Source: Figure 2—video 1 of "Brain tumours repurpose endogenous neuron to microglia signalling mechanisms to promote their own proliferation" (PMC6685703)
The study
The authors express the oncogene AKT1 in neural cells of living zebrafish larvae, as a model of early brain tumour formation, and study calcium in these cells and their contacts with microglia.

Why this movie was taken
It is the control recording, without AKT1, for comparison with AKT1-expressing cells. Neural cells express tagRFP only (red), under the neural beta tubulin (NBT) promoter system. The b-actin:GCaMP6f line carries a calcium sensor in all cells (green, brighter when calcium rises). Larvae were anaesthetised and their brains imaged on a spinning disk confocal with a 20x/0.75 objective, 1 frame per second for 300 s. Right: red and green merged. Upper middle: a smaller green-only panel, probably a region from the same recording (not stated). Left: a plot labelled deltaF/F against time (0 to 300 s), with red marks that fill in along the trace as the movie plays. Which cell was measured and the larval age are not stated; no scale bar is visible.

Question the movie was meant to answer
How does the calcium signal in control neural cells behave over five minutes?

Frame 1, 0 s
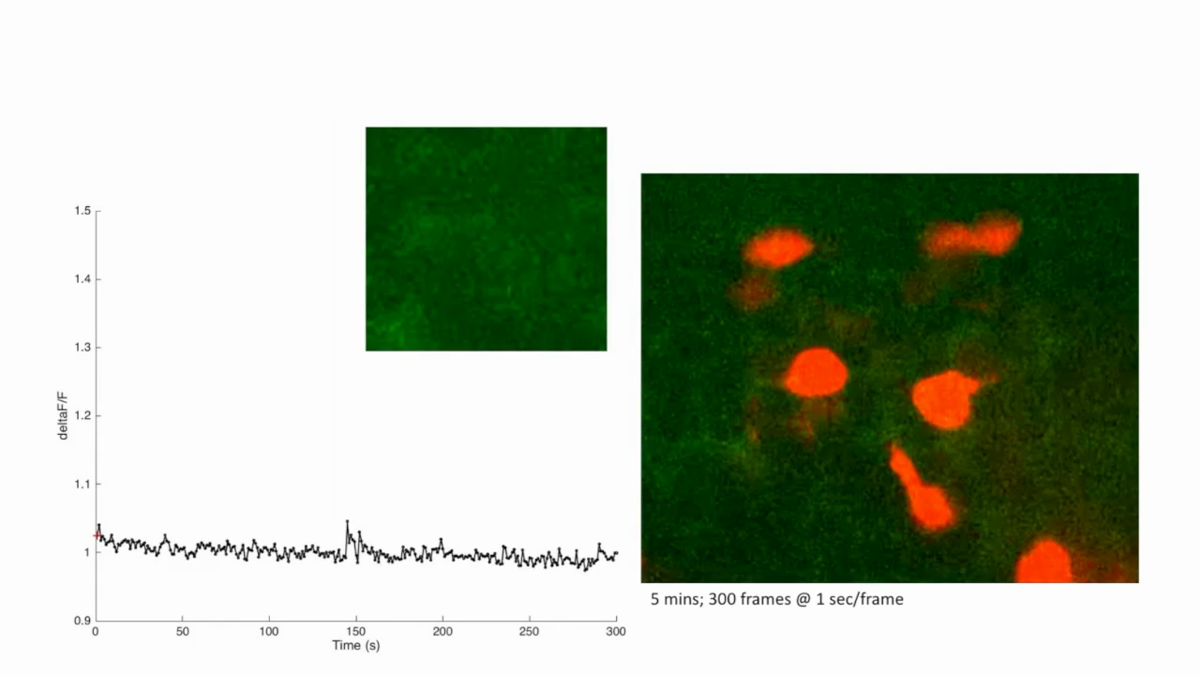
Control neural cells in this living larval brain are at rest, holding cytosolic calcium low. Neurons normally do this by pumping calcium out of the cell and into the endoplasmic reticulum; opening of voltage-gated channels, glutamate receptors or store-release channels lets it rise briefly, coupling activity to secretion, gene expression and signalling to neighbours, including microglia. GCaMP6f reports such rises because calcium-bound calmodulin makes its fluorophore brighter. All cells carry the sensor, whereas tagRFP picks out only scattered neural cells: several rounded somata, some with a short process, and fainter ones probably out of focus. TagRFP therefore gives identity and shape, not activity.

The experiment asks how often calcium rises without AKT1, giving the baseline for judging the oncogene's effect. At 0 s GCaMP6f is dim and diffuse, and no tagRFP-positive soma stands out by its calcium signal. The sensor-only panel is an enlargement of the tissue around the round soma. The pre-drawn trace starts near 1.02 and stays within about 5% of 1, with one small, brief, two-peaked rise near 145–152 s. Since its baseline is 1, it is probably F/F0 despite its label. The slow decline could be bleaching. Anaesthesia may suppress firing, and sensor in surrounding cells could dilute a single cell's signal, so quiet here does not prove these cells are silent.

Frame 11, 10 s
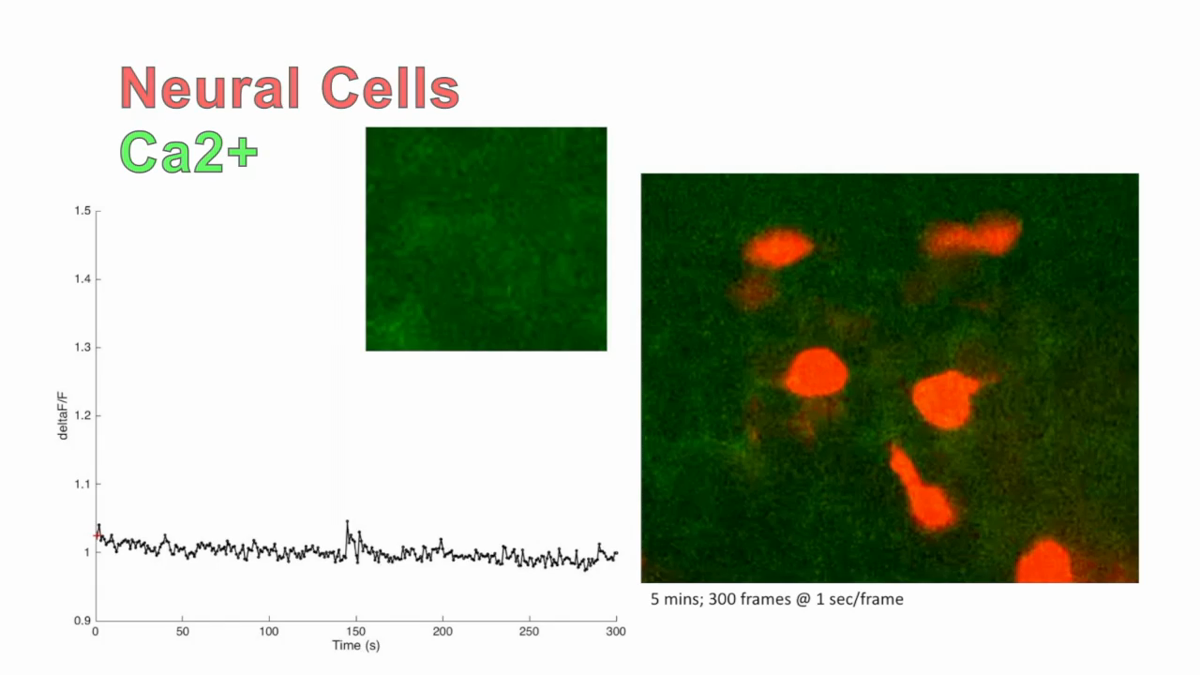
Nothing can yet be said about how calcium behaves over time in these control cells, because the recording has not started to play. The red mark on the trace is still at its first point. The tagRFP-positive somata and even the fine grain of the GCaMP6f signal look the same throughout, whereas live frames taken a second apart should at least differ in noise. The unchanged picture is therefore a held first frame, not ten seconds of measured calcium stability.

What stands is the starting state: GCaMP6f is dim and diffuse, and no labelled soma is visibly in a calcium transient. That fits low resting calcium, but one instant cannot separate a quiet cell from one caught between transients, which with GCaMP6f typically fade within a second or a few.

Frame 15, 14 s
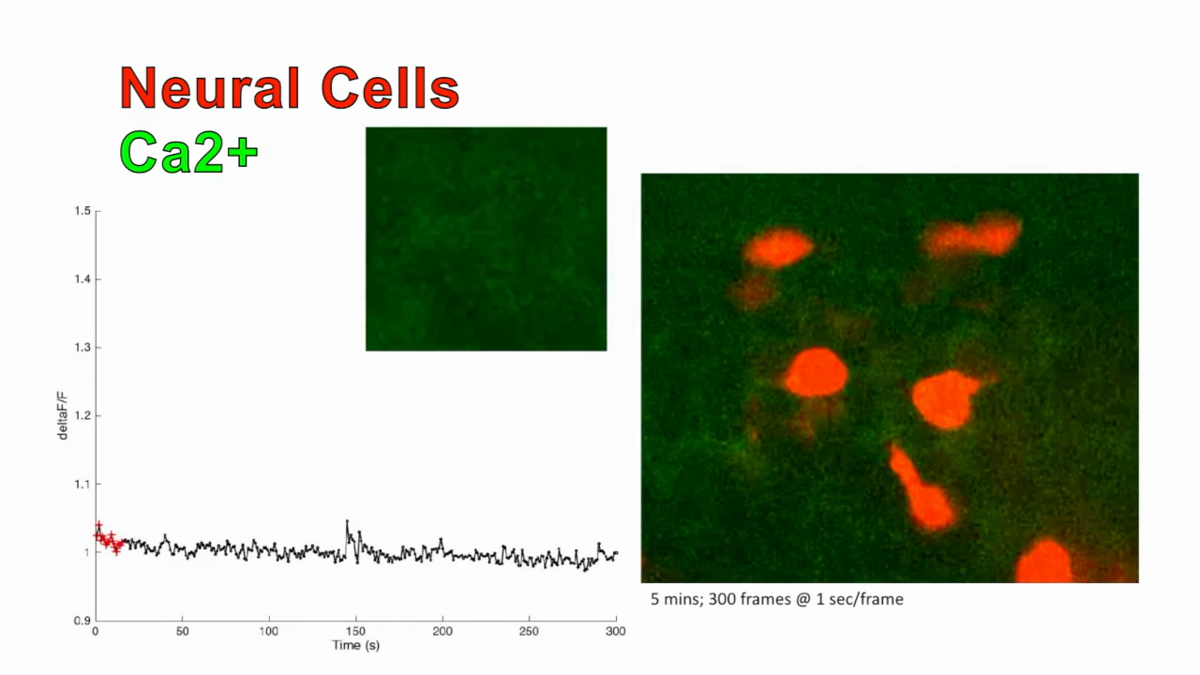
The measured control signal shows no calcium transient in its first 14 s or so. The marked part of the trace starts near 1.03, briefly touches about 1.04, then settles to 1.00–1.02. A cell opening its calcium channels or releasing calcium from its stores would normally give a sharp GCaMP6f rise and slower decay. This small early decline fits bleaching better, though calcium settling after illumination begins is possible.

The GCaMP6f-only panel shows its first new image at 14 s, about a sixth dimmer than the held opening image, and it has lost its brighter patch. The change comes in a single step across the whole panel while the trace falls by only 1–2%, so a display change is more likely than many cells lowering calcium together. The tagRFP-positive somata in the merged view are still held on the opening image, so they add nothing yet about calcium over time.

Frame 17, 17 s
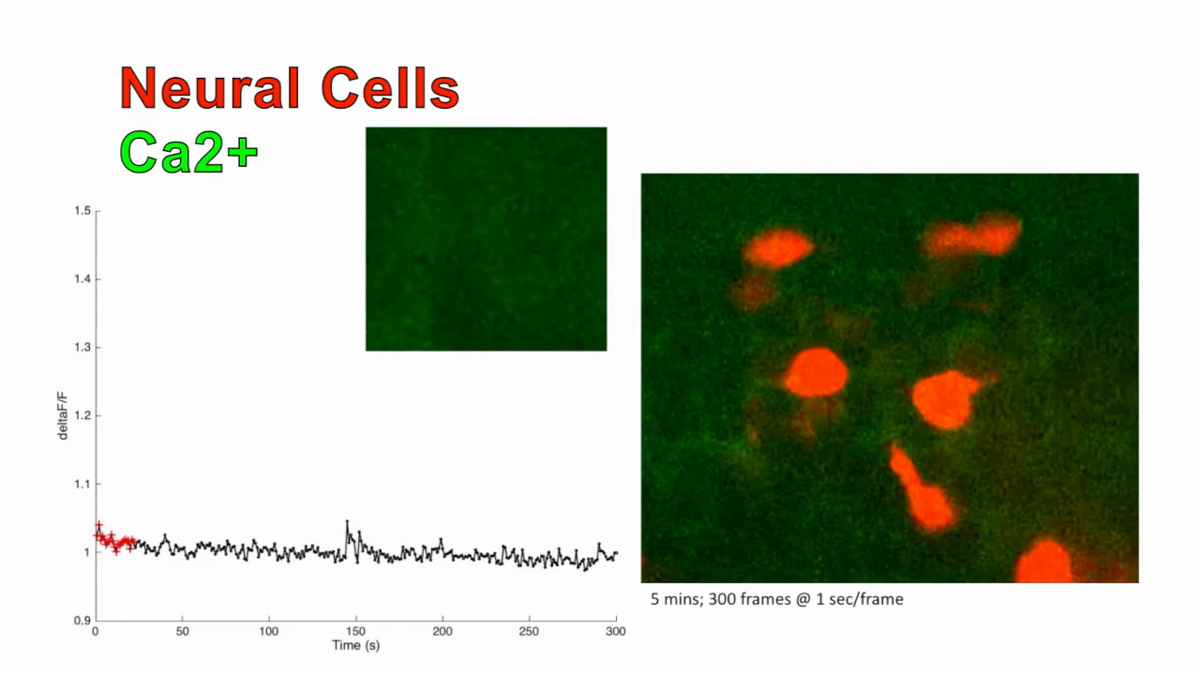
The measured control cells still hold calcium near baseline: the marked trace now reaches about 22 s and stays around 1.00–1.02, with no step up and slow decay of the kind a burst of firing or a store release would give. The early decline has paused, so part of it was probably a brief settling or noise at the start rather than bleaching, which should continue for as long as the light is on.

In the GCaMP6f-only panel, faint mottling shifts from moment to moment, but no patch brightens and then fades in place as a cell in a transient would. These shifts are no larger than noise and compression, so they do not show cells signalling. The tagRFP-positive somata and their surroundings are still identical to the opening picture in the merged view, which has not yet begun to play, so its constancy says nothing about their calcium.

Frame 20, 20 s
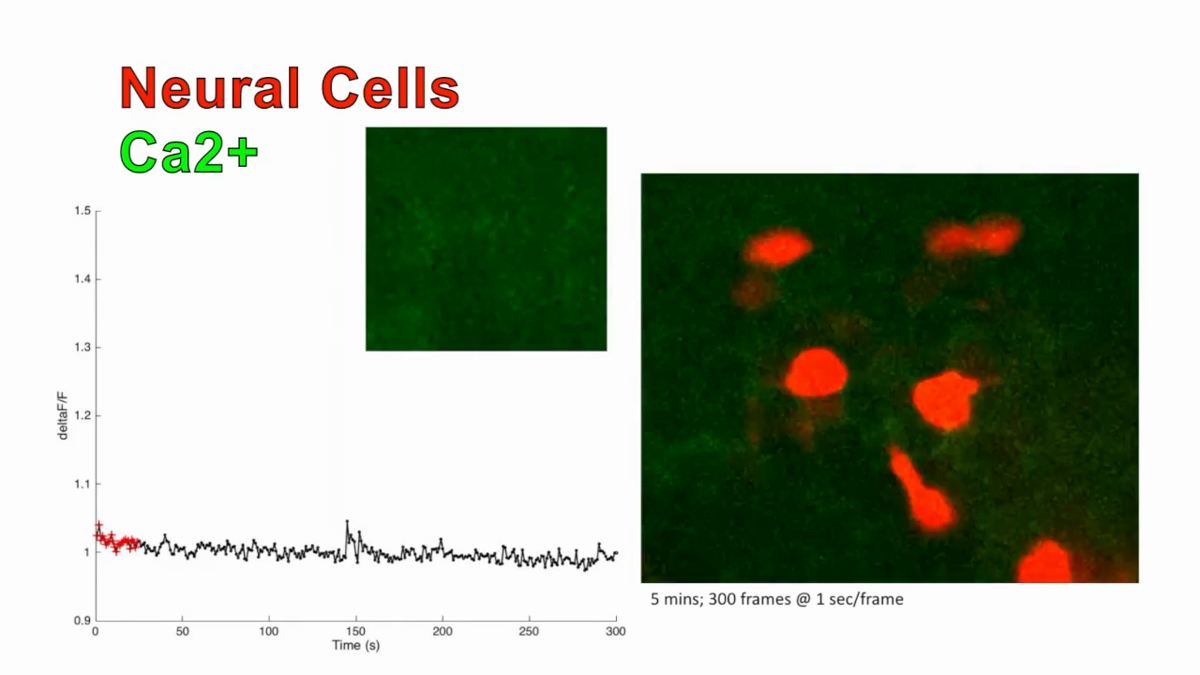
Calcium in the measured control cells stays near baseline, with the marked trace holding at about 1.01 to roughly 25 s and showing no transient. These cells are probably still balancing a small resting leak of calcium with pumping, without a burst of firing or store release large enough to register.

The merged view now starts to play. GCaMP6f dims by about a fifth across the whole tissue in one step, including over the tagRFP-positive somata, and its fine grain changes. A real fall in calcium is unlikely to reach every cell together while the trace and the GCaMP6f-only panel stay level, and bleaching should not come as one step. A display change as the held opening image gives way to live ones is more likely.

No soma or neighbouring cell brightens on its own. The labelled somata keep their positions and outlines, so drift or a focus shift is unlikely to be hiding a response.

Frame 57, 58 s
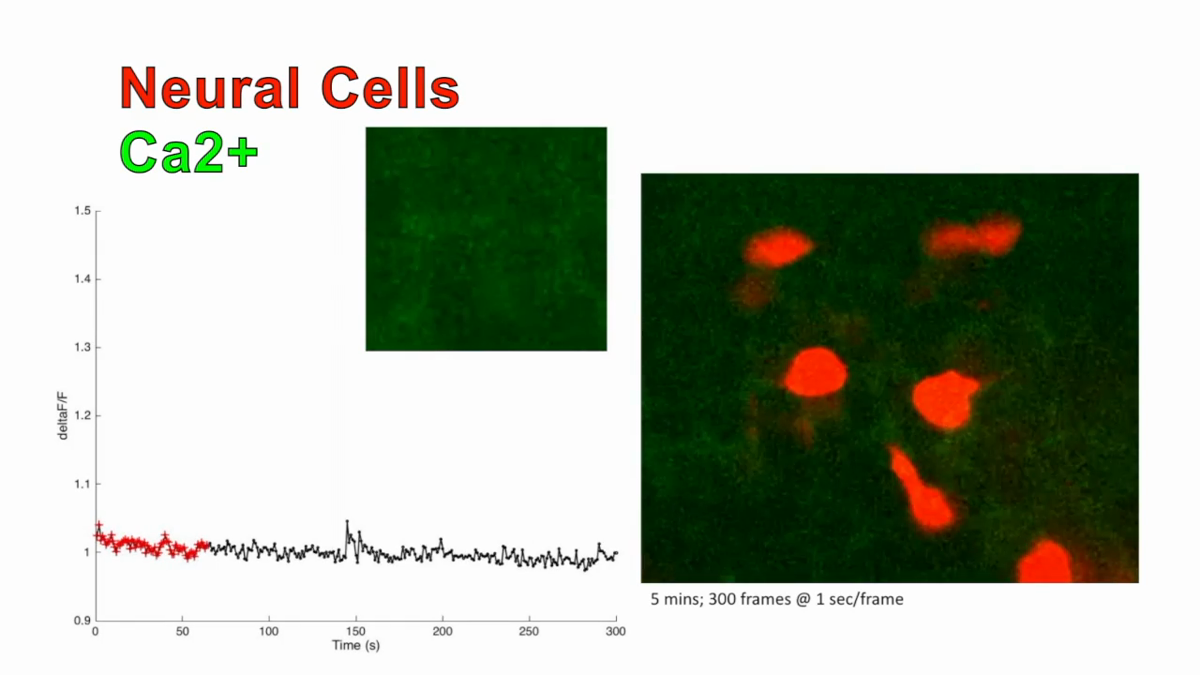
The control neural cells stay quiet through about the first minute, with no sustained or repeated calcium rise. The marked trace reaches roughly 65 s and stays between about 0.99 and 1.03. Its largest feature is a bump of about 2% near 40 s that lasts a few seconds. This could be a weak response diluted by neighbouring cells, but it barely exceeds the trace's own jitter, and no tagRFP-positive soma or adjacent cell visibly brightens around then.

The baseline slips from about 1.015 to 1.00, so the early decline has resumed; slow bleaching again fits, though a small fall in resting calcium cannot be excluded. The labelled somata keep their shape and position.

Two limits remain. Strong tagRFP could hide a modest GCaMP6f rise inside these somata in the merged view, and sampling once per second could miss isolated spikes. The evidence therefore argues against large, prolonged transients more strongly than against all firing.

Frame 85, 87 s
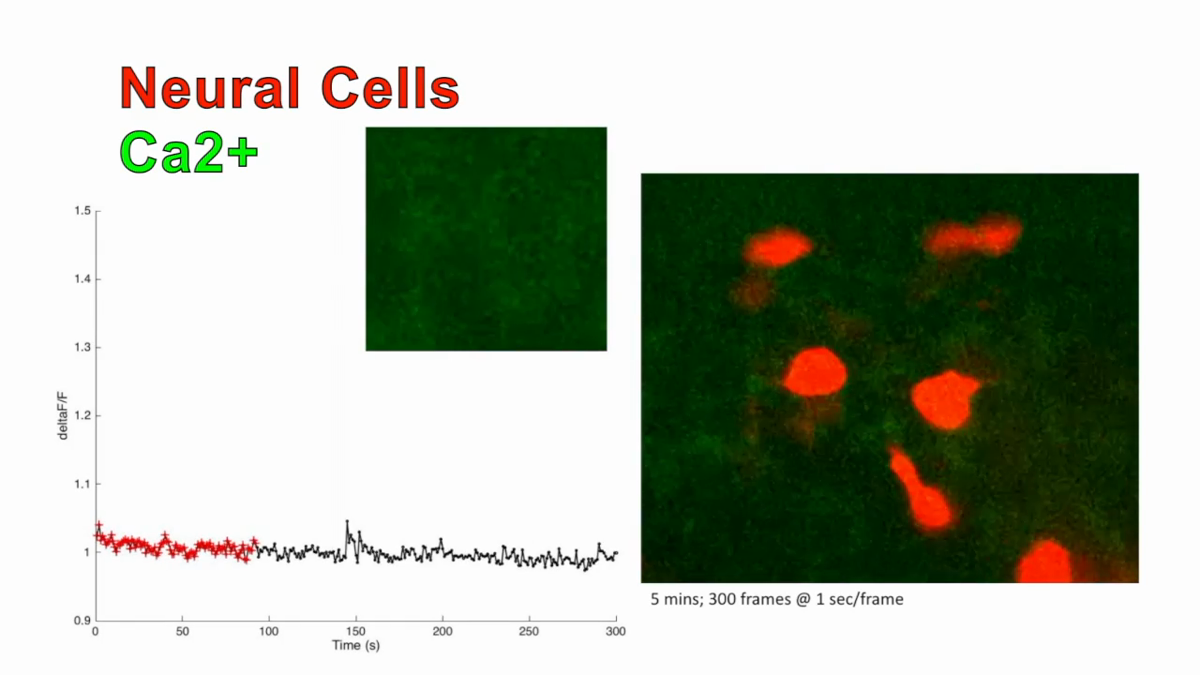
The measured control cells keep calcium near rest through about a minute and a half, but one spot in the tissue beside them may be signalling. The marked trace reaches roughly 93 s and stays between about 0.99 and 1.02, with no abrupt rise and slower decay. The baseline now falls little, which fits bleaching that slows after a faster early phase, although resting calcium could also have settled.

In the GCaMP6f-only panel, a small patch without visible tagRFP, about half a soma's width from the round soma on the side away from the process-bearing soma, brightens at about 58–61, 70–74 and, most strongly, 84–86 s, fading within a few seconds each time. The 70 s episode also appears in the merged view, about 15 s late. The patch is only about a quarter as wide as the round soma, so an unlabelled process, or part of a cell, repeatedly admitting or releasing calcium would fit; something moving through focus is also possible. The trace shows no matching rises, so this patch is probably not what was measured.

The brightening stays local. Zebrafish cerebellar radial glia have calcium events lasting about 7–11 s [PMC8706707], so one-second sampling should catch a strong spreading wave. None crosses this plane, though anaesthesia may contribute.

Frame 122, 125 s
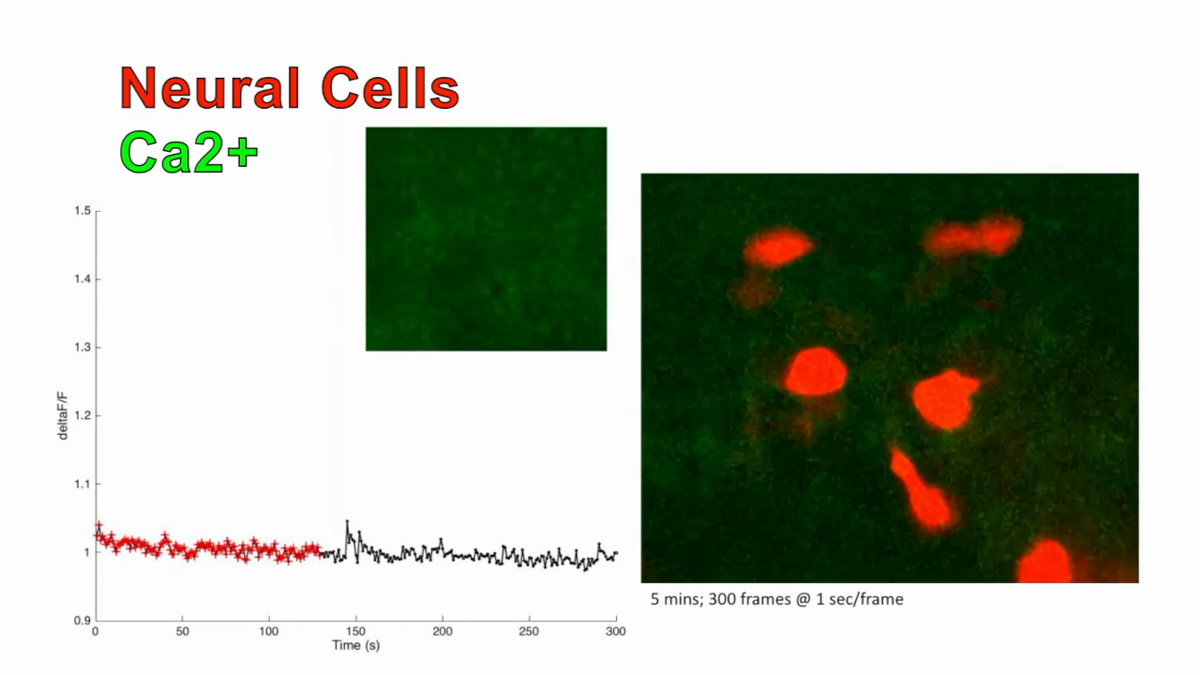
Control neural cells stay calcium-quiet past two minutes: the marked trace reaches about 130 s and remains near 1.00, within roughly 2% either way, without a rise and decay that stands out from its jitter. The average is nearly flat, so the cells are probably keeping calcium entry and removal in balance. Slow bleaching could still offset a very small rise in resting calcium.

This steady stretch also sets the detection limit: a rise of about a percent would be lost in the jitter. Plotted size underrates what a cell does. In the companion AKT1 recording, a cell that visibly flashes lifts its trace by only about 4–10%, so even a clear response may look small on this scale. In mouse cortex under typical population imaging, often fewer than 10% of single spikes are detected with GCaMP6 [PMC8060029]. Lone spikes could therefore pass unseen here.

The tagRFP-positive somata keep their outlines and short processes. GCaMP6f brightens for about a second beside the round soma, on the side facing the process-bearing soma, near 109 s and again a few seconds later in the delayed merged view; it is too brief to call a response. With only a few labelled cells in this plane, this quiet may not represent the whole brain.

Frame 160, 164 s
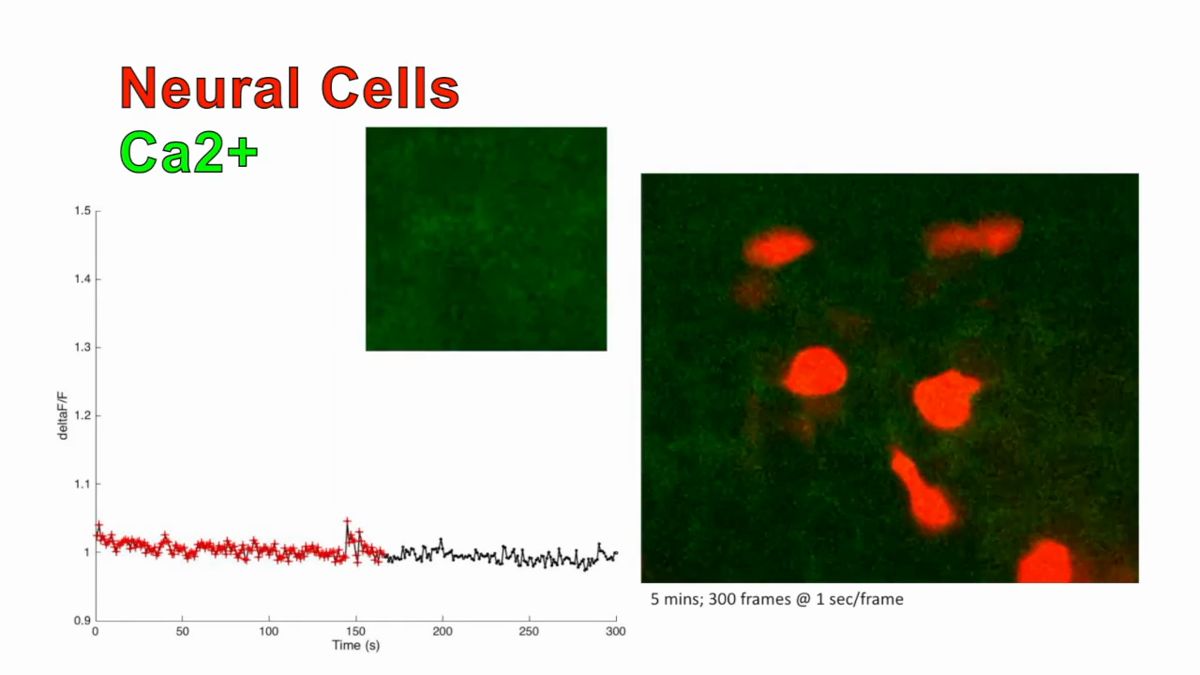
The measured control cells may show their first brief calcium rise, small and soon over. The marked trace jumps from about 0.99 to 1.045 within one sample near 145 s, holds near 1.015–1.025 until about 149 s, dips to 0.985, peaks again at about 1.03 near 152 s, then returns to baseline by about 160 s. The sharp start and slower fall fit a short burst of calcium entry or store release, followed by pumping. The 4–5% size would suit a weak response or one diluted by quiet neighbours.

No tagRFP-positive soma brightens with it, so the source is unknown. At 145–147 s a small GCaMP6f patch at the margin of the imaged field lights up and fades, close to the first peak, but it also brightens near 60 s when the trace stays flat, so it is a weak candidate. The labelled somata hold their positions and areas, which argues against a twitch or focus change.

At about 157–158 s a curved GCaMP6f streak appears beside the elongated soma for one or two seconds. It could be a brief rise in an unlabelled cell or process, or something passing through; it comes as the second peak has already faded and cannot explain the peaks. No wave spreads through the tissue.

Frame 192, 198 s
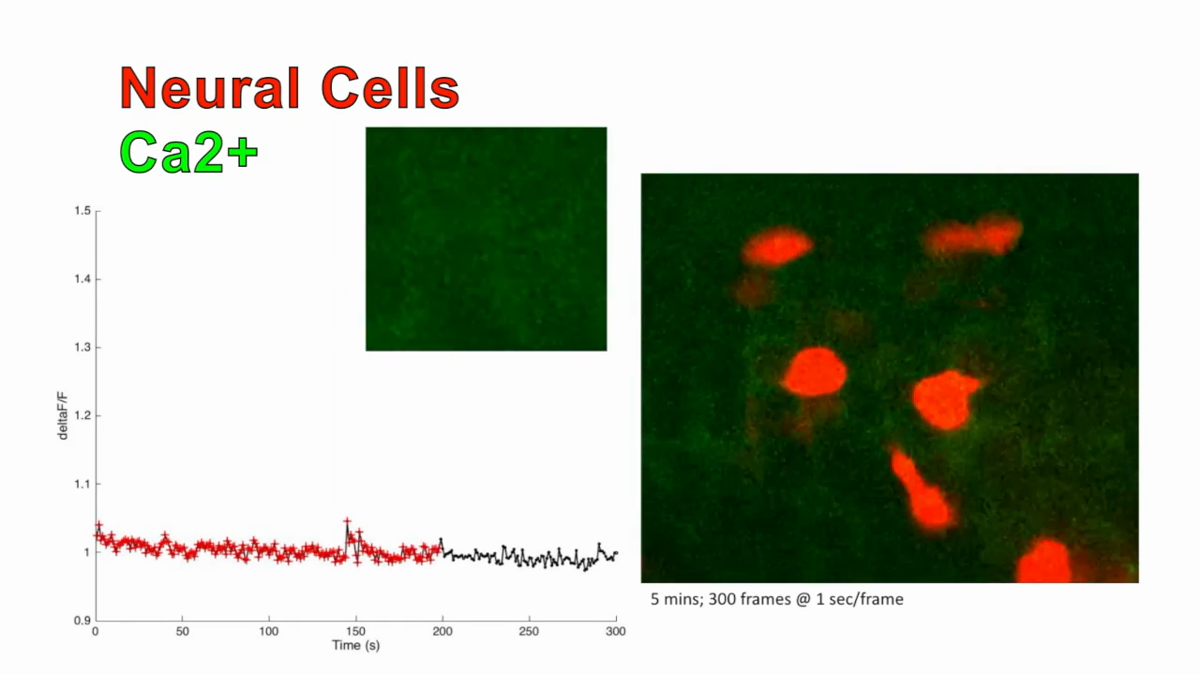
The measured control cells fall quiet again after the possible rise near 145 s, but the tissue around them is not wholly still. The marked trace, now reaching about 198 s, stays between roughly 0.985 and 1.01, with no new jump and decay. The two peaks, about 7 s apart, therefore did not begin a regular oscillation; if real, the cells cleared the calcium and resumed resting balance. A dip around 165–175 s and recovery to 1.00 is too small to separate from jitter.

At about 165–168 s GCaMP6f brightens right beside the round soma, on the side facing the process-bearing soma, in both the sensor-only panel and the merged view, then fades within a few seconds. A brief calcium rise in an unlabelled neighbour or process would fit.

Near 190 s the whole sensor-only panel brightens for a single image. The same moment reaches the merged view at 198 s, where the rise is patchy and strongest among the central labelled somata. TagRFP does not change, so a focus shift or display refresh is unlikely. A short volley of activity in many fine processes could do this, as could a momentary change in excitation of the sensor alone. The trace only reaches about 1.01 near that time. The somata keep their shapes, and the streak beside the elongated soma does not return.

